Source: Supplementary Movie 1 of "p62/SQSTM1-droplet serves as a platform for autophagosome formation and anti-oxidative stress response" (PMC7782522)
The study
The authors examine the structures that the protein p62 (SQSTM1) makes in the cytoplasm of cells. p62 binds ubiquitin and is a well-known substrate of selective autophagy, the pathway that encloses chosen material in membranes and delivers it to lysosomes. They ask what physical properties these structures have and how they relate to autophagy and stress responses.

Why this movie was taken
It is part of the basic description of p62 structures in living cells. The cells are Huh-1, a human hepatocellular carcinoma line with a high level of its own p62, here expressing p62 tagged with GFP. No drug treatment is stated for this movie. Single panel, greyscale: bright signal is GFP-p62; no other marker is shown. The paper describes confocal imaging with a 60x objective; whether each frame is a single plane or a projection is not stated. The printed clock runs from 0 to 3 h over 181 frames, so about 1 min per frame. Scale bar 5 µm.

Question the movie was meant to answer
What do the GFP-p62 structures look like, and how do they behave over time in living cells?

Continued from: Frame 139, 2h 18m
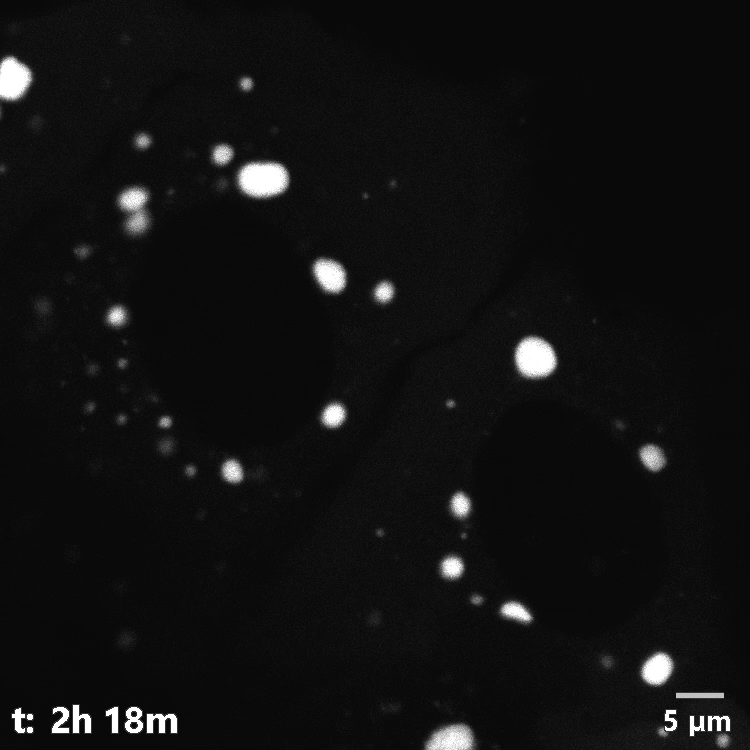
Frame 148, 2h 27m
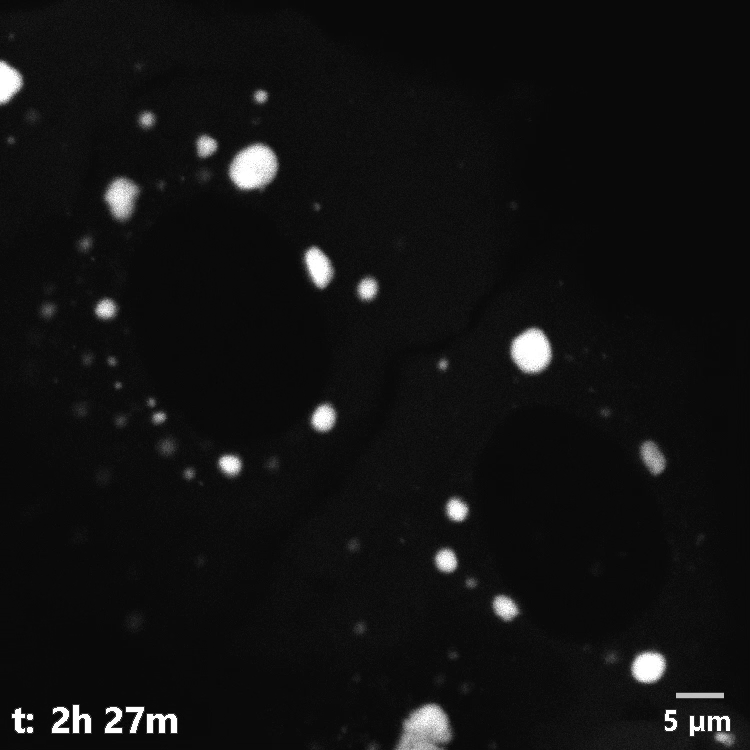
The long-separate pair of p62 bodies beside the upper nucleus finally coalesces, settling what the earlier contacts left open. The boundary between them fills in by 2h 20-21m, leaving a waisted body that becomes a club shape by 2h 24m and a single body with one blunt, tapering end by 2h 27m. Mere overlap in depth would not readily produce this progressive loss of the waist. Long contact followed by fast joining suggests that the slow step was bringing the surfaces together, probably displacing an unlabelled membrane or other barrier; a depth offset could also have delayed it.

The largest body narrows to a teardrop at 2h 20-24m, then is nearly round by 2h 26m, so even this large droplet can relax within minutes once local stress eases. In the lower cell, the wedge left by the retracted tail becomes a compact oval, completing its recovery. Other bodies beside each nucleus lengthen meanwhile, so the deforming forces remain local.

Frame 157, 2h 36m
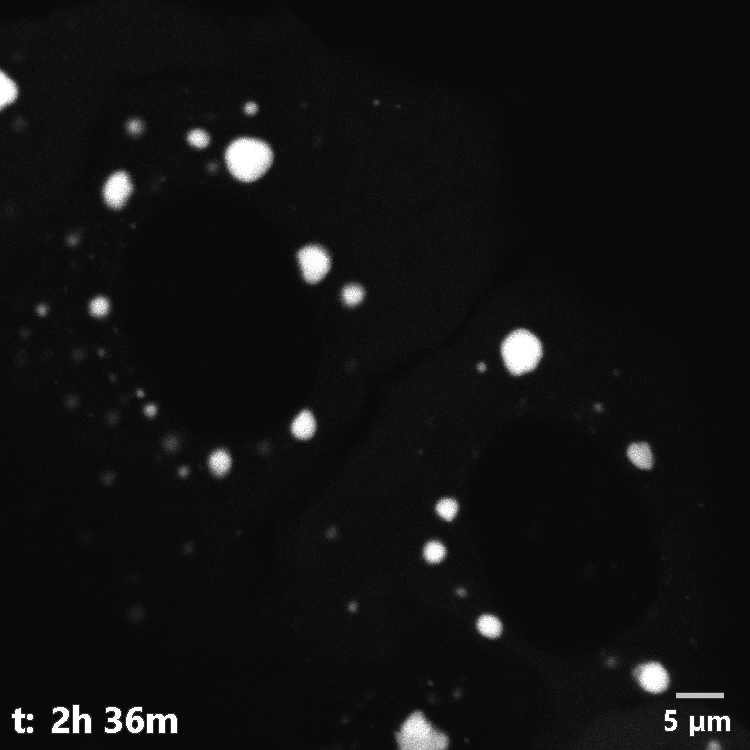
The p62 body formed by the late merger beside the upper nucleus stays whole but does not become round. Its blunt, tapering end is drawn in, and it is a smooth oval at 2h 36m, about 15 minutes after the boundary disappeared, yet its length is still about 1.35 times its width, as at 2h 27m, after a brief stretch to about 1.5 near 2h 30m. Its single outline and steady signal further support true fusion over overlap. Surfaces joined much faster than the merged body relaxes, either because it is viscous or because local forces hold it elongated.

On the other side of this nucleus, an elongated body becomes wedge-like by 2h 32m, angular at 2h 33-34m, then a broader teardrop. Local squeezing, turning or uptake of a droplet from another depth could explain this; its bright neighbour remains separate. The largest body develops flattened sides around 2h 30-32m and recovers only partly.

In the lower cell, the dimmer body stretches along the nucleus, then shortens into a compact, angular shape without visibly dividing. A droplet of about 1 µm comes roughly 5 µm closer to the large bright body but has not touched it. No large body disappears, so autophagic clearance is still not evident.

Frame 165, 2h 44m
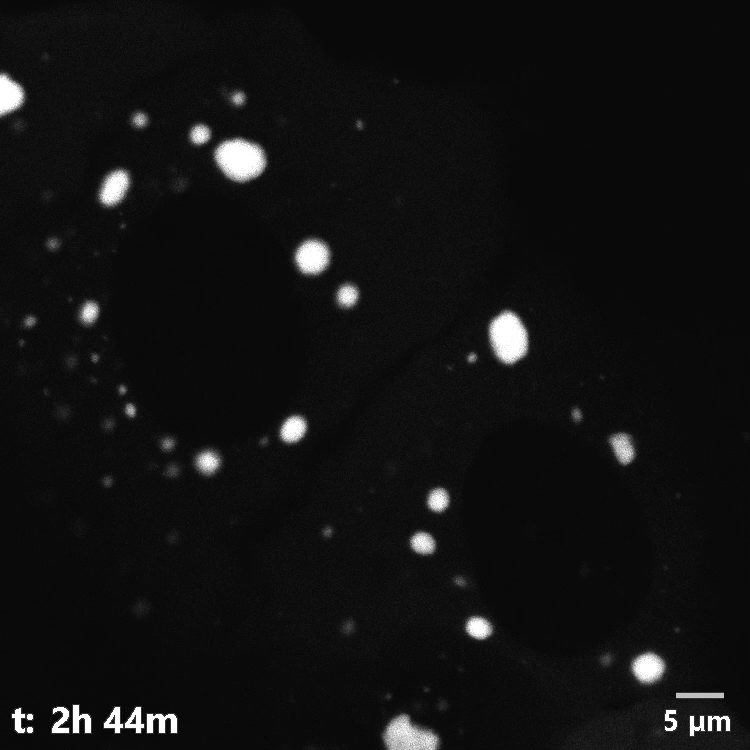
The p62 bodies show relaxation and deformation side by side, so surface tension still competes with local stress. Across the upper nucleus, the body left as a teardrop at 2h 36m draws in its narrow end and is round, about 3.5 µm wide, by about 2h 41m, staying so through 2h 44m. It sheds no visible piece, and its bright neighbour remains separate, so that neighbour's uptake did not cause the rounding.

Others move the opposite way. The body formed by the late merger is drawn out from an oval into a blunt rod by 2h 38-41m, about 1.8 times as long as wide, and is shortening again at 2h 44m. Its signal stays steady and no droplet joins it, so local stretching or turning is undoing its relaxation. The large bright body by the lower nucleus goes from nearly round to a distinct oval by 2h 43m, while its tiny neighbour drifts along with it without touching; their shared motion suggests that surrounding cytoplasm carries both. The dimmer body beside this nucleus becomes elongated and notched by 2h 43-44m. Indentation by an unlabelled organelle or turning of an irregular body could explain this, and no fragment visibly separates. The largest body in the upper cell also flattens into a broad oval. No major body fuses or disappears.

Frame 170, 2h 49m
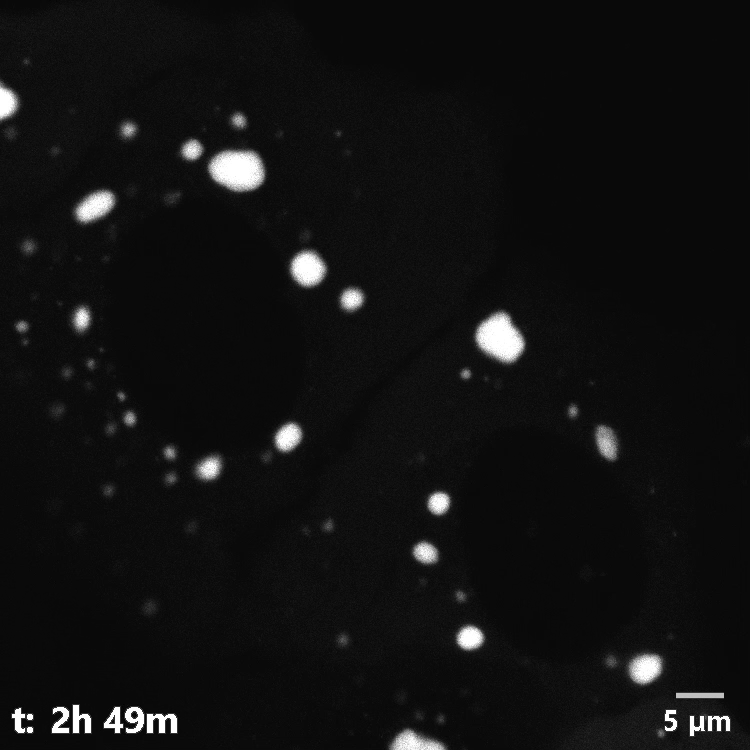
The p62 bodies are still being sheared and indented locally, with no fusion or loss among the large ones. In the upper cell, the oval body beside the nucleus slides about 2-3 µm, swings its long axis and draws out, most slender around 2h 48m. Its neighbours shift less, so it is probably stretched or turned by a local flow or cytoskeletal pull. The largest body stays a broad, blunt oval, while the body that rounded at 2h 41m remains nearly round, so the stress is not shared across the cell.

In the lower cell, the large bright body goes from a smooth oval to angular, with a shallow indentation by 2h 48-49m. Its tiny neighbour is still separate, so capture of that droplet is not the cause; an unlabelled organelle pressing on it is plausible. The dimmer body loses its notch and becomes a smooth spindle without visibly shedding a piece, favouring transient indentation or turning over piecemeal autophagy. It dims around 2h 47m, but a depth shift could explain that.

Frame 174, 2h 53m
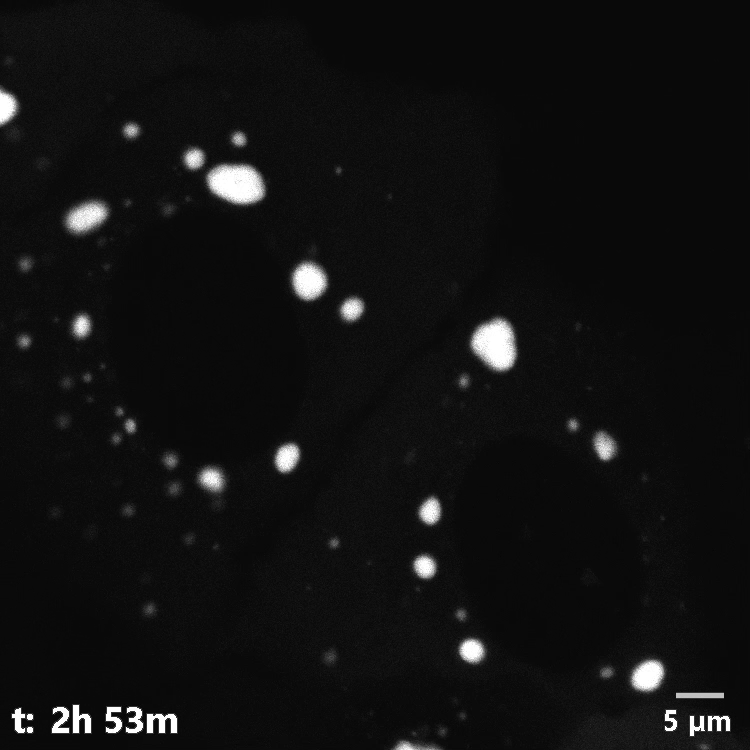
The p62 bodies are relaxing from earlier deformation while new local stresses appear, again without losing material visibly. In the lower cell, the large bright body fills in its shallow indentation by about 2h 52m but stays a blunt wedge, so it has recovered only part of its round form. The dimmer spindle beside this nucleus becomes brighter and compact by 2h 51m, looks briefly irregular at 2h 52m, then settles as a short oval. Turning or a return toward focus could contribute, and its recovered brightness argues against reading the dimming at 2h 47m as degradation. Across the nucleus, one of two neighbouring droplets rounds while the other lengthens slightly, so stress differs over only a few micrometres.

In the upper cell, a faint droplet nears an oval body at 2h 50m and is not visible by 2h 51m. Capture is possible, but the body does not clearly enlarge, so loss of focus fits equally well. The body drawn out at 2h 48m remains elongated.

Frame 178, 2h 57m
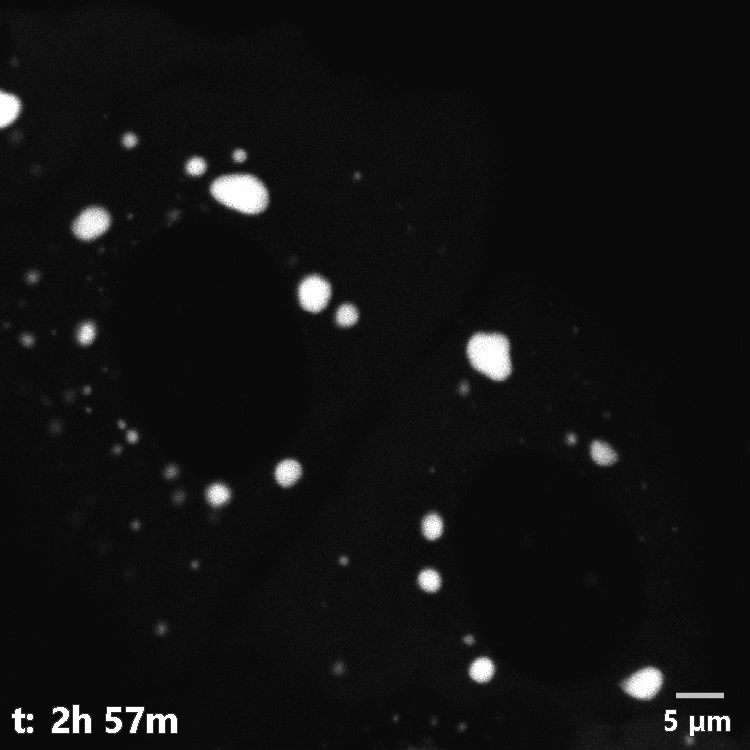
The p62 bodies take up another small droplet, repeating in a few minutes the sequence seen near 1h 11m: quick joining, then slower rounding. At the end of the lower nucleus farthest from the upper cell, a droplet of about 1 µm closes on a smooth oval body, lies almost against it at 2h 55m and is continuous with it as a protrusion by 2h 56m. By 2h 57m only a short point remains and no separate droplet is left, so fusion fits better than overlap or loss of focus.

In the upper cell, the body drawn out at 2h 48m shortens into a broader oval, and one across that nucleus goes from oval to round by 2h 55m, so both recover as local stress eases. The largest body instead tapers at one end. The large bright body in the lower cell becomes blocky and slightly notched while its tiny neighbour stays separate, so it is probably still being pressed by an unlabelled structure.

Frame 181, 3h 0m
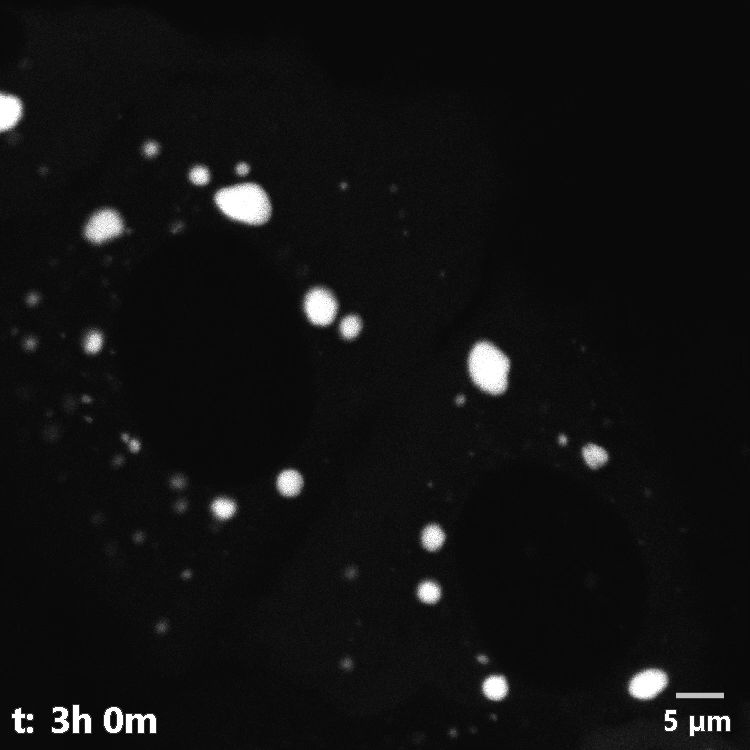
The p62 body at the far end of the lower nucleus finishes taking up its small neighbour: the point left by the merger is nearly gone by 2h 58m, and a smooth oval remains through 3h 0m. No droplet reappears, which supports fusion over overlap. The large bright body in this cell loses its blocky corners and becomes an oval with a shallow notch on one side, so it has only partly recovered; its tiny neighbour is still separate. An oval body beside this nucleus also rounds. In the upper cell, the largest body tapers further, and the closely spaced pair beside the nucleus stays unmerged.

Over three hours, repeated coalescence and shape recovery show bodies that behave as viscous, liquid-like condensates, continually deformed, probably by organelles and cytoskeleton; shape alone does not exclude a soft gel. The large bright body of the lower cell has also widened steadily, from about 3.5 to about 5 µm, with no fusion seen that is large enough to explain it. Continued recruitment of newly made or dilute GFP-p62, or of droplets too small to see, is likely, though a shift in focal level could contribute. No large body is clearly cleared, but without LC3 or lysosome markers the movie cannot exclude autophagy of small droplets or of pieces too small to see.

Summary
P62 molecules link to one another and to ubiquitin chains (known from other work), and in the two Huh-1 cells followed here GFP-p62 gathers into cytoplasmic bodies from under 1 to about 5 µm, mostly around each nucleus. The bodies act as viscous, liquid-like droplets. Touching pairs merged early (by 4 min in the lower cell, 12-13 min in the upper), and later fusions followed near 1h 10m, 1h 21m, 1h 51m, 2h 20m and 2h 56m, with probable captures of tiny droplets at 1h 24m and 2h 10m. Surfaces joined within minutes; rounding took from a few minutes to about 10, and the body formed at 2h 20m was still oval at 2h 36m and was then stretched into a rod. The cytoplasm, probably through organelles and cytoskeleton, kept deforming individual droplets: one became crescent-shaped at 49 min and round by 56 min, and another grew a tail at 2h 14m that later retracted. Many contacts did not lead to fusion, or did so only after a long delay. Merging enlarged some bodies and explains some loss of small ones, but the body capping the lower nucleus widened steadily from about 3.5 to 5 µm without a visible fusion large enough to account for it, probably by recruiting more p62. The large bodies that stayed in view persisted to 3h, without visible shedding.

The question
The movie answers the descriptive question clearly: GFP-p62 forms compact, mostly rounded perinuclear bodies that move, merge, deform and recover over minutes. The best evidence is the fusion at 1h 8m to 1h 21m, the merger at 1h 51m to 2h 0m, in which the product's signal matched its two partners, and the recovery from a crescent at 49 to 56 min. It answers the material question only partly. Fusion and rounding favour a liquid, as reported for p62 droplets in other cells (PMC5939046), but p62 exchange was not measured in this movie, a gel-like fraction remains possible, and the GFP tag or its expression could alter behaviour. In companion movies of the same study, a bleached spot inside a GFP-p62 body blurs away within about 2 min, and a purified body falls apart during 1,6-hexanediol treatment; both fit a mobile interior. This movie does not settle how the bodies relate to autophagy: no large body is clearly cleared, but no LC3 or lysosome marker is shown.

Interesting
First, droplets can touch or nearly touch without merging; the larger upper-cell pair stayed separate until about 2h 20m. A membrane or surface layer may block contact. Confidence is high for delayed fusion, low for its cause, since depth offsets could contribute. Fast volumetric imaging with ER and LC3 markers, then correlative electron microscopy, would test this.

Second, the body capping the lower nucleus held a p62-poor pocket about 0.7 µm across at 2h 3m to 2h 4m, closed by 2h 6m. It could be a vesicle, membrane finger or internal vacuole. Confidence is moderate that it was real, low on its identity. Imaging in three dimensions with membrane and LC3 markers would help.

Third, neighbouring droplets deform independently, so stress is local. Confidence is fairly high, though tumbling contributes. Depolymerising microtubules or actin while labelling organelles would show what pushes; FRAP and fusion timing would check that droplet viscosity itself had not changed.

